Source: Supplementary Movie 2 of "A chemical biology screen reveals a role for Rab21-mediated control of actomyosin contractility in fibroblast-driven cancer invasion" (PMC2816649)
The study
The authors culture human carcinoma-associated fibroblasts (CAFs) with collagen-rich matrices, treat them with compounds or with siRNAs against Rab proteins (small G proteins of vesicle traffic), and test how the cells handle the matrix and whether squamous carcinoma cells later invade it.

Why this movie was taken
It is one of the time-lapse films comparing control and Rab-depleted CAFs plated on a deformable collagen-rich matrix. Here the CAFs were transfected with siRNA against Rab21; the label in the frame reads "Rab21 siRNA#4", one of several single siRNA sequences used. A control film is a separate movie. Single panel, greyscale transmitted light (it looks like phase contrast; the paper does not say), with no fluorescent marker. There are 91 frames; the frame interval, total duration and scale are not given. The "VIDEOMACH.COM" box in some frames is a software watermark.

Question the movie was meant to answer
How do CAFs treated with Rab21 siRNA behave on a deformable matrix, in their shape, their edges and their position, and does the matrix around them change?

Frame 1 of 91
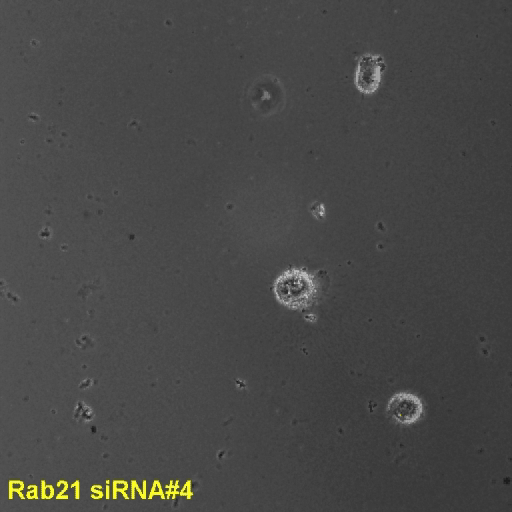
Carcinoma-associated fibroblasts (CAFs) are contractile stromal cells sitting here on a soft, collagen-rich matrix. Normally a fibroblast grips such a matrix through integrins, pushes out actin-driven protrusions, then pulls with actomyosin, so the force that spreads and moves the cell also drags and reorganises the matrix. In other cells, Rab21 binds integrin α-subunits and helps carry β1 integrins through endosomes and back to the surface, supporting adhesion turnover. The siRNA therefore tests whether CAFs short of Rab21 can still attach, extend edges, move and pull. The frame cannot show how much Rab21 remains.

At the start, the three clear CAFs are little spread: two are nearly round and one is a short oval, each with the bright phase rim of a tall, weakly flattened cell. This suggests recent plating, although poor adhesion could look the same. The central cell has a thin, faint fringe on one side, probably a first lamella or a bleb. A fourth round body lies out of focus, perhaps a cell still above the matrix. Individual collagen fibres are not resolved, and there is no visible alignment around the cells. Small particles scattered between them, if embedded in or stuck to the gel, could report traction by moving together toward a cell.

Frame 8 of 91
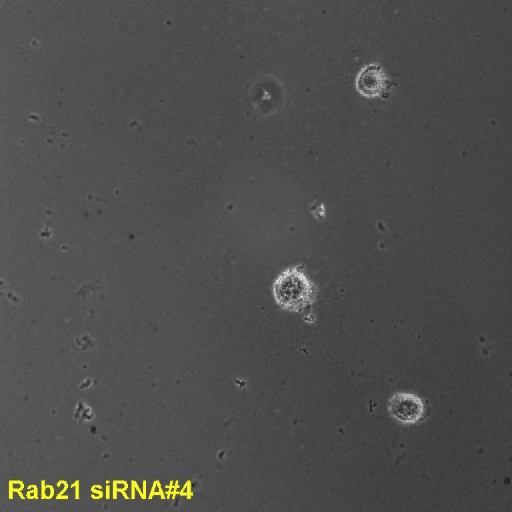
The CAFs are testing their surroundings with short-lived protrusions, and the central cell appears to let go of matrix it had been holding. Its pale, dark-edged fringe is drawn back into the body within the first three steps. Over the same steps several specks on that flank spring away from the cell, by up to about a tenth of its diameter, while particles on its other sides stay put. That looks like elastic recoil, so the fringe was more likely a small lamella gripping and tensing the matrix than a bleb. Actomyosin probably pulled it in as its adhesions failed. A grainy zone remains on that flank, and a small ragged bump appears elsewhere.

The upper cell goes from a short oval to nearly round as its ragged, active edge shifts from its top to its side. The lower cell puts out a spray of thin, dark spikes on one flank, probably filopodia-like probes, which have shortened by the end.

All three keep bright rims and none gains a lasting spread edge. Some CAFs treated with Rab21 siRNA can therefore probably load the matrix briefly, but grip is not kept here.

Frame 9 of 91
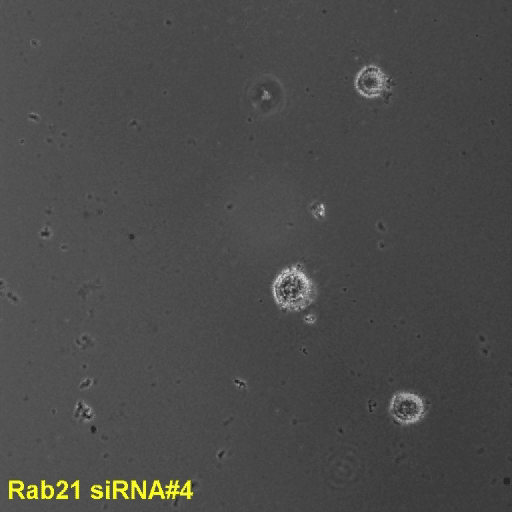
The CAFs remain rounded and continue only local edge activity, with no lasting change in spreading or position over this single frame step. The upper cell keeps its ragged protrusions on the same side, though their outline has altered, so this edge is still being remodelled rather than advancing. The lower cell looks slightly less oval, but the difference is too small to separate from ordinary cortical fluctuation. The central cell is essentially unchanged. Their persistent bright rims indicate that the bodies remain tall, so none has yet turned protrusion into a flattened, adherent lamella.

The matrix shows no coordinated pull: the larger particle clusters beside the cells stay put. A few tiny specks shift or appear independently, probably drifting in the medium, so only the stationary particles are useful as possible traction markers. One step cannot distinguish a Rab21-related adhesion defect from slow early spreading.

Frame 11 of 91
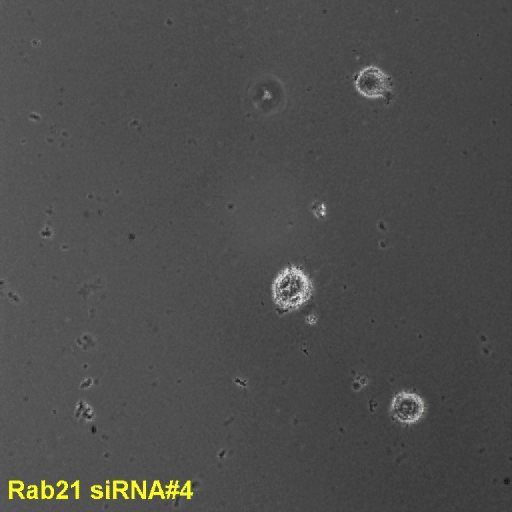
The CAFs keep their edges active, and the site of activity moves around each cell, but protrusion still does not become spreading. The central cell loses the grainy fringe on one flank and builds a small, dark, ragged bump on the opposite lower margin over two steps, leaving its body slightly angular. This probably reflects local actin protrusion or blebbing at a new site while cortical contraction draws in the old one. The upper cell keeps its ragged side, and its bright rim now opens there, giving a slight teardrop outline. Cytoplasm may be pushing into that edge, the most persistent one so far. The lower cell is round again, so its earlier oval shape did not last.

The matrix still shows no pull, since the settled particles keep their spacing around the cells. The new cluster beside the lower cell came into focus from blurred rings, so it probably sank from the medium rather than being dragged in.

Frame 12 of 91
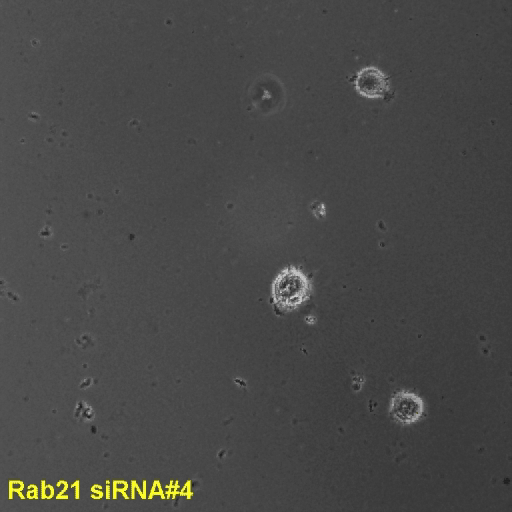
The CAFs are now putting out small protrusions at several places on their margins at once, still without flattening. The upper cell keeps its ragged side and adds short, dark projections on the opposite side, so its edge activity is no longer confined to one flank. In the central cell, the lower bump has persisted and bulged slightly outward, and small dark knobs have appeared beside it and on the far shoulder. The lower cell shows a few fine irregularities, but these are close to frame-to-frame flicker. Such scattered, short projections probably reflect local actin protrusion or blebbing before any one front dominates; phase contrast cannot tell these apart.

The bright rims remain, so the bodies are still tall. Particles across the field shift together very slightly, which is stage drift rather than cell-directed pull. The small cluster near the lower cell rearranges within itself, probably because it is loosely settled, so it is a poor traction marker.

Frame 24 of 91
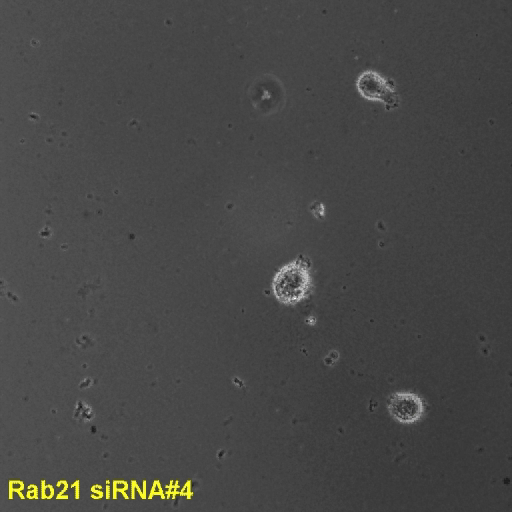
Two of the CAFs have moved from scattered edge activity to one dominant protrusive side, the first polarity in this film to last over many frames. The upper cell's far-flank projections first lengthen and are then withdrawn while its ragged edge on the other side extends, making the body pear-shaped; the tip broadens into a knobbly cluster, and at the end a second knot of knobs sprouts on the flank just behind it. The central cell withdraws its lower bump, then builds a ragged protrusion at the opposite pole, and its body shifts slightly that way, leaving faint grainy material behind that may be a retraction remnant. Probably actin assembly is concentrating at one pole while actomyosin contracts the rest of the cortex, although the knobbly ends could equally be clusters of blebs. The lower cell stays essentially round, with brief small knobs.

None has flattened: the bodies keep their bright rims, so polarity is appearing without broad spreading. The matrix shows no visible pull in this interval, since settled particles beside the cells hold position. The loose cluster tumbles from the lower cell toward the central one while its neighbours stay still, so it is probably drifting freely rather than being dragged by matrix.

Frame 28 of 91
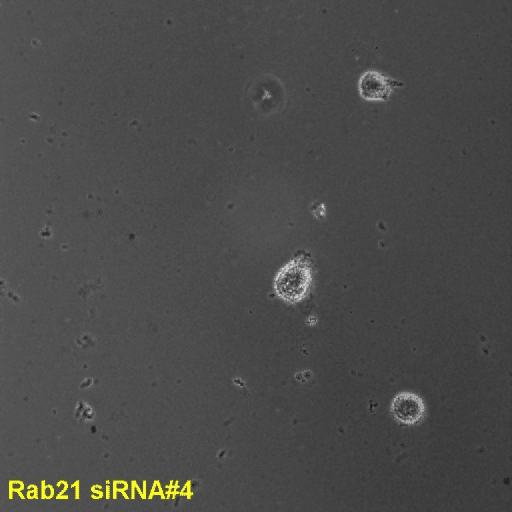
The upper and central CAFs keep their polarity but use it differently: one moves its front to a new spot on the same side, while the other enlarges its front. In the upper cell, the second knot on the flank grows into a separate prong beside the old tip. The old tip then draws back to a blunt corner as the newer prong becomes a thin, pointed process and the body rounds up. Protrusion was therefore re-sited rather than the tip splitting; the new site probably had more actin support while cortical contraction took in the old one. The central cell's protrusion widens into a cap with an arched, then ragged, margin, and its body tapers into it, which fits a small ruffling lamella better than isolated blebs. The lower cell loses its slight irregularities and stays round.

No body has clearly advanced or flattened. One loose speck lies against the central cell's flank, but other nearby specks also wander. A speck ahead of the central cell's cap shifts very slightly toward it, too little on its own to call matrix pull. The loose cluster now moves away from the line between the two cells, supporting free drift.

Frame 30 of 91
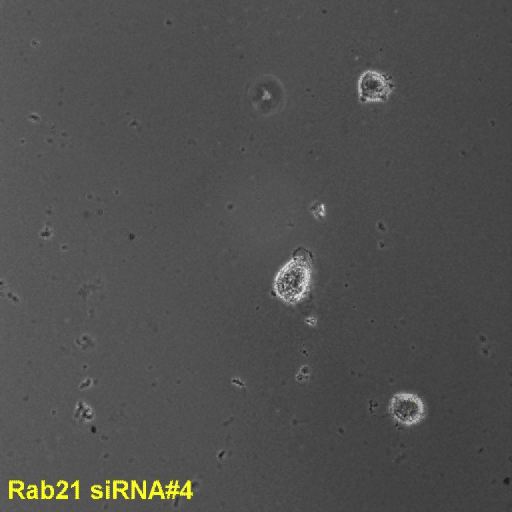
The upper CAF loses its front while the central CAF consolidates its own, so polarity in these cells is still reversible. The upper cell keeps its thin spike for one step, then pulls it in during the next, leaving short dark knobs on that flank and a squarish body with corners at its base. The spike was therefore not a stably gripped front, as I suggested earlier; weak adhesion under cortical actomyosin tension would explain the quick loss, but normal probing would too.

The central cell's cap clears into a pale, thin zone bounded by a dark arched edge, and the body narrows slightly behind it. This strengthens the case for a small lamella with a ruffling margin, though a large bleb remains possible. The lower cell becomes slightly angular, with a small dark bump at its lower margin, probably renewed local protrusion.

All three bodies stay tall and in place. Settled particles hold their spacing, so matrix pull is still not visible.

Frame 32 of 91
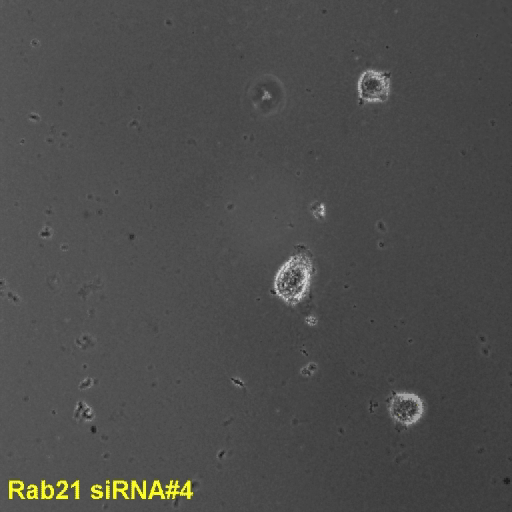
The lower CAF becomes active again at its margin, after the thin spikes it showed early in the film had gone. Its lower bump persists and looks slightly larger, and small dark projections appear on the shoulder and flank facing the nearby particle group. This probably reflects renewed actin probing or blebbing at a new site, so the cell is not simply late to start; it probes in bouts and holds no front.

The central cell's front is changing again: its clear cap loses its sharp dark arch, which breaks into knobs and then fades to a faint grainy fringe, while the bright, granular body extends into its base. Cytoplasm probably flows into the protrusion as its margin collapses. A ruffling lamella folding back and a bleb being refilled would both look like this, so the earlier lean toward a lamella is less secure. The upper cell clears most of its flank knobs, leaving a squarer body with dark points at opposite corners, possibly small grip sites.

All three bodies stay tall and in place. Settled particles barely move over these two steps, so they cannot show whether any edge is pulling.

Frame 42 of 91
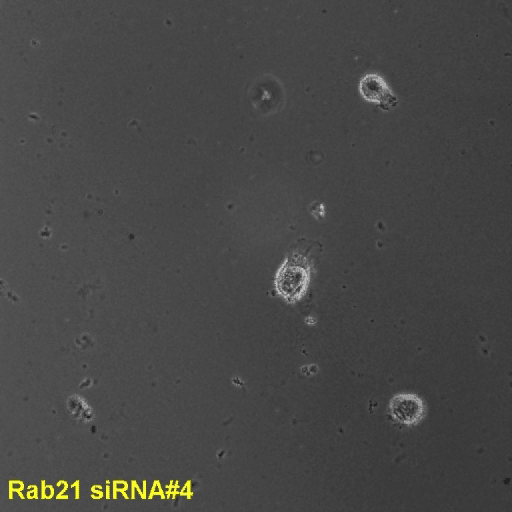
The central CAF is making the strongest attempt at spreading so far, and it is now probably pulling on the matrix. Its front reopens within a few frames and then holds as a thin, widening fan with a dark, ragged margin. Granular cytoplasm enters the fan's base, while the bright rim closes around a more compact body behind it. This persistence and thinness favour an actin-driven lamella with a ruffling edge over a refilled bleb, so some protrusive machinery still works after Rab21 siRNA treatment.

A speck lying clear of the fan's edge creeps steadily toward it, by a little under a tenth of a body diameter in this interval. A pair of fainter specks beside it and a speck well off one flank also begin to shift inward. Motion of separate specks that the visible edge has not reached is best explained by tension carried through the gel. The bright cluster further ahead stays still, perhaps because it only rests on top.

The upper cell first smooths into a dome, losing its corner points, so these were not lasting grip sites. It then grows a knobbly process from a lower corner and becomes pear-shaped again. The lower cell loses its shoulder projections and stays tall. No inward creep is seen around these two. The altered distant cluster was joined by a body sinking from the medium.

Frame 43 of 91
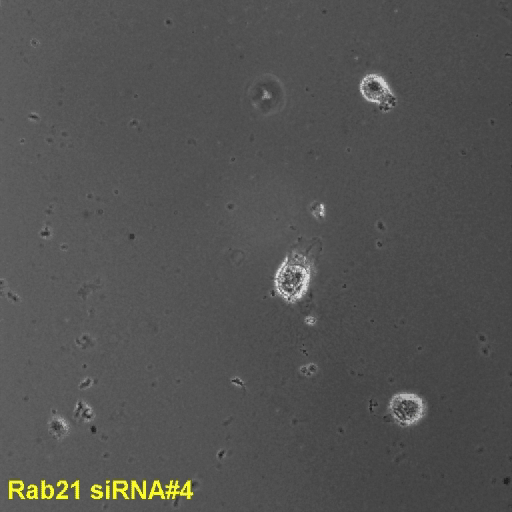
The CAFs keep probing, and the lower cell now has the clearest new protrusion. At its lower flank, on the side facing the settled particle group, scattered dark knobs give way to a small, smooth-looking, pale lobe that projects past the bright rim. This is probably a bleb or a first small lamella, and its outcome over the next frames should help separate the two. The neighbouring particles do not move toward it, so it is not visibly pulling on the matrix.

The central cell holds its fan, but the ragged margin redraws as fine curved lines on one side, which fits continued ruffling without advance; the body has not followed. The upper cell's knobbly process becomes slightly shorter and more compact, perhaps starting to retract, though one step cannot show that.

The sunken body I described as joining the distant cluster has separated from it and moved away, so it was only passing by and says nothing about traction.

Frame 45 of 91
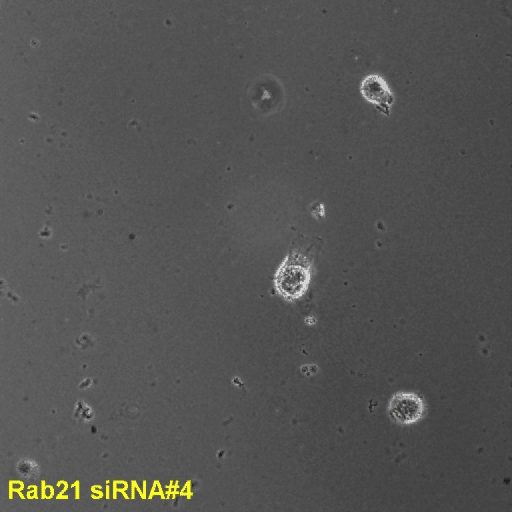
The CAFs are still protruding, but only the central cell keeps a lasting thin front. The lower cell loses its pale flank lobe by the end of the interval, leaving a smoother round margin. Such a short life fits a bleb drawn back by cortical actomyosin, although a small lamella that never gripped would look the same.

The upper cell remodels its process rather than withdrawing it: the knobbly cluster narrows and then becomes a short, streaky point. Actin may be bundling there, or the tip may be folding as it retracts; its earlier spike vanished quickly, so this one need not be gripping.

The central cell's fan persists with a broken, redrawn outer margin, while the bright rim closes more fully between fan and body. The body thus stays tall and contracted instead of flowing into its front, even though the front has probably begun to tension the matrix. Settled particles scarcely move over these two steps, which are too short to show the slow inward creep seen ahead of the fan.

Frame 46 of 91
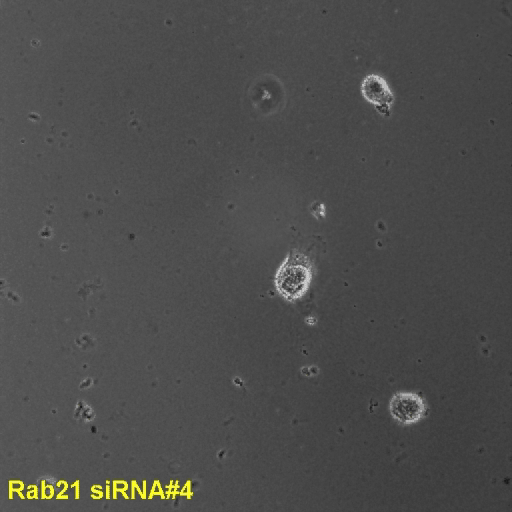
The CAFs are moving their edge activity around again without spreading. In the lower cell, the bright rim closes over the flank where the pale lobe had been, while small dark knobs appear on the opposite shoulder and side. The cortex probably sealed and contracted at the old site as blebs or short actin protrusions started at a new one, so this cell still has no lasting front.

The upper cell's streaky point shortens into a compact, knobbly cluster. This favours a folding or retracting tip over a stable, gripping actin bundle. The central cell keeps its fan, with granular cytoplasm still in the base, but the outer margin is fainter and more broken, and the body has not followed. One step cannot tell ruffling from the start of withdrawal.

Settled particles keep their spacing apart from a slight shared stage shift, and two small clusters below the central cell only turn in place. One step is too short to show the slow matrix creep toward the fan.

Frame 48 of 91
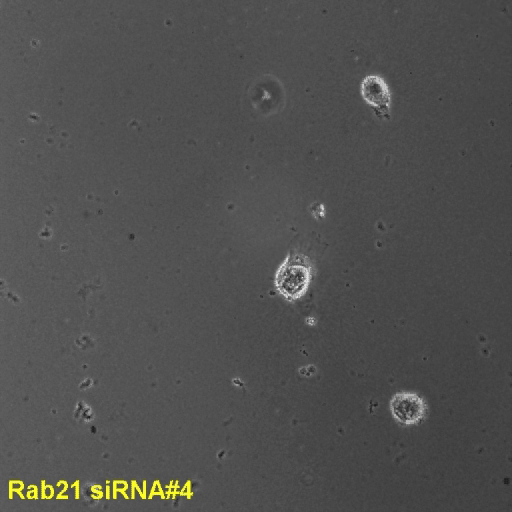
The upper CAF is reworking its process rather than withdrawing it. The compact, knobbly cluster first keeps a small dark tip, then opens into a broader, paler wedge with a ragged end, as the bright rim extends down one side and the body tapers into it. This weakens my earlier lean toward a retracting tip; actin is probably renewing the protrusion at the same pole, although overlapping blebs could look similar.

The central cell still holds its fan. Its faint outer margin briefly sharpens into dark curved lines, then breaks up again, with fine streaks running out from the body. That reversal at about the same reach fits ruffling better than withdrawal; the streaks may be actin ribs or retraction fibres. The lower cell loses its shoulder knobs and stays round, so that activity was also short-lived.

All three bodies remain tall and in place. The speck ahead of the fan hardly moves over these two steps, so its inward creep is slow or pausing, and the faint edge of the fan is now close to it.

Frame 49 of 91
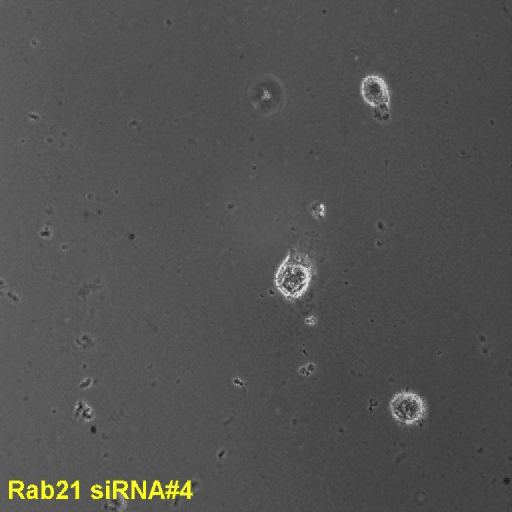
The upper CAF changes the form of its process again without moving its body. The ragged wedge becomes a blunt, rounded, granular lobe at the same pole, with a slight neck where it meets the body. Cytoplasm has probably been squeezed into the process by cortical contraction, which makes a large bleb or bleb cluster more likely than the renewed actin front I favoured in the last note, although a folding ruffle could also round up this way.

The central cell keeps its fan at about the same reach, with the margin still faint and broken and fine streaks persisting, so its front is neither advancing nor clearly withdrawing. The lower cell, smooth a frame ago, shows a tiny dark projection at its top and knobs at its lower flank, probably another round of brief probing.

All three bodies stay tall, and settled particles beside them keep their spacing, so this step shows no matrix pull.

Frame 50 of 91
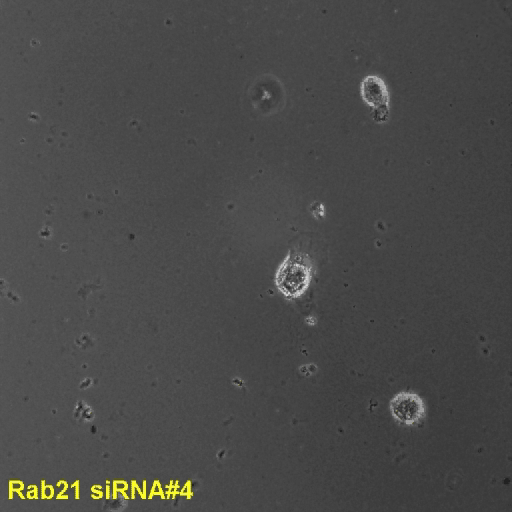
The CAFs did not visibly change their behaviour over this single step: each keeps the edge it had, and none spreads or moves. The upper cell holds its granular lobe and the slight neck behind it, with only the lobe's outline redrawn. The lobe has therefore not been quickly drawn back, but because the frame interval is unknown, that persistence cannot separate a large bleb from a folded ruffle.

The central cell keeps its fan at the same reach. Its base looks slightly smoother and its streaks fainter, though image compression softens fine texture here, so this is not good evidence of withdrawal. The lower cell retains the tiny projection at its top and the knobs at its lower flank, still without forming a front.

All three bodies stay tall, and the settled particles do not visibly shift in this step. Counted from frame 24, however, the speck ahead of the central fan has come about a sixth of a body diameter closer, so this front is not mechanically idle even while its shape is steady.

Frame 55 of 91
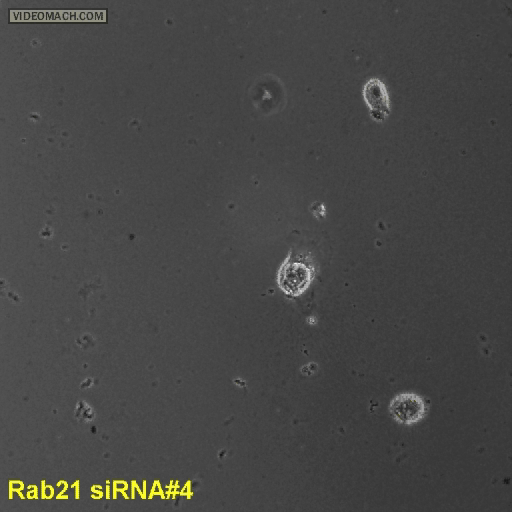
The upper CAF is drawing in its process while keeping the same pole, and the central CAF is drawing matrix toward its fan. The upper cell's granular lobe loses its rounded outline at once and opens into a ragged, knobbly end, which then narrows and shortens over the next steps into a small dark cap, as the bright rim closes down around its base. This ragged breakup makes the single large bleb I considered earlier less likely than a folding ruffle or bleb cluster. The body's far end also moves slightly toward the process, so the whole cell shortens; cortical actomyosin is probably contracting it against a poorly gripped tip.

The central cell keeps its faint fan at about the same reach, while the rim between fan and body draws into a more complete ring around a rounder body. The speck at the fan's outer edge moves clearly inward. The fan's faint edge may now touch it, so rearward flow on the sheet could carry it as well as tension in the gel. The lower cell loses its projections and becomes slightly oval, with only a tiny dark knob on one flank.

The bright cluster further ahead and the particles around the other two cells share only a slight stage shift.

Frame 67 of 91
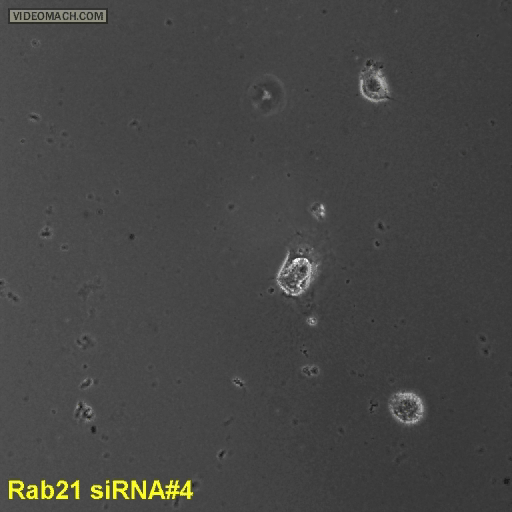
The upper CAF abandons its old pole and builds a new front at the opposite end, with its body following a short way. Its lower process is absorbed and knobs appear around a rounder margin. A thin spike then extends from a lower corner while dark knobs gather along the top and grow into a ragged cluster. The spike finally shortens, suggesting a weakly held retraction fibre, though a filopodium-like probe is possible. Actin assembly has probably shifted poles while actomyosin draws in the old one. The body shift is small, but it shows that protrusion and body movement are not fully uncoupled in this cell.

The central cell keeps its fan, and its compact body becomes a slanted oval reaching slightly further into the fan's base, where dark granules are clearer. Cytoplasm may be entering the front slowly, without full spreading. The speck at the fan's edge is drawn in by about another tenth of a body diameter, and a speck well off the cell's flank also creeps closer. The second lies beyond any visible edge, so the matrix itself is probably under tension. The lower cell shows brief flank knobs, then returns to a tall, nearly round form.

No inward creep is seen around the upper or lower cell, so visible pull stays local to the cell with the lasting front.

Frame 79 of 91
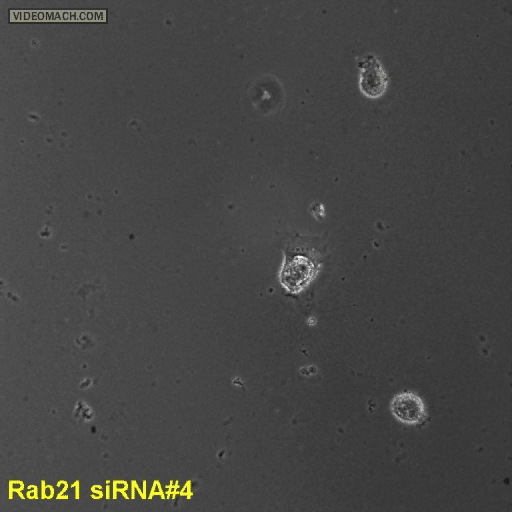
The upper CAF keeps its new pole and its body follows a little further, the clearest sustained polarity it has shown. Its spike is drawn in early, leaving a smooth, rounded rear, while the knobbly front persists; a knob on its flank comes and goes. Both ends then lie slightly further in the front's direction, so this is a small displacement, probably actin protrusion or blebbing at one end with actomyosin contraction behind, not just a shape change.

The central cell's faint fan becomes a clearer, broader sheet with a nearly straight margin, drawn to points at its corners, and dark granules at its base. One corner coincides with the speck that has been coming in from ahead, which fits an edge attached to matrix and held under tension, yet the tall body stays behind it. The lower cell sprouts knobs and a brief point on one flank, ending slightly oval with a ragged fringe there.

The speck well off the central cell's flank moves further inward, as do two faint ones ahead of the sheet, so local matrix pull continues as the front firms up. The bright cluster ahead keeps its place, probably because it only rests on the gel. No comparable inward shift appears around the other two cells.

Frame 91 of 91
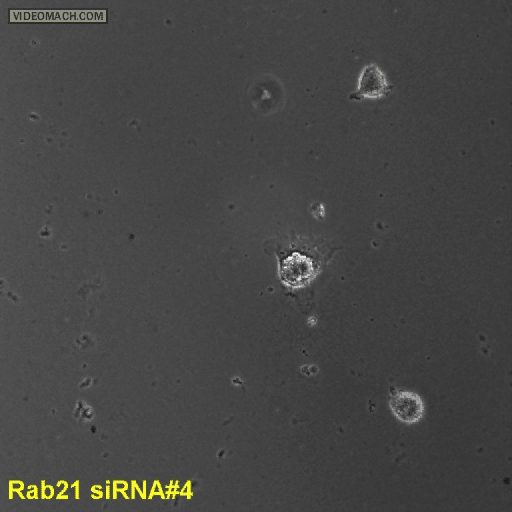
By the end of the film the CAFs still change polarity without spreading or travelling far. The upper cell dismantles the front I had called its clearest sustained polarity: the knobbly cluster is absorbed, the body rounds up with scattered knobs, and then a dark pointed process grows at the former rear with smaller knobs on the opposite flank. Actin assembly or blebbing has probably been redirected while the cortex contracts. The lower cell likewise loses its fringe, raises and loses a pale, ragged lobe near its top, and then tapers toward a new knobbly protrusion on the far side.

The central cell keeps its sheet, but the straight margin breaks into a ragged fringe and one corner lengthens into a thin process. Its body becomes more compact and its rear moves slightly forward, so contraction continues with grip under the sheet, without full flattening.

The specks drawn toward the central cell hold most of their displacement, so local matrix tension is probably maintained. Around the other two cells the matrix looks undisturbed. Limited spreading with weak, local pull would fit impaired adhesion turnover after Rab21 siRNA, but attributing it to Rab21 loss needs the control.

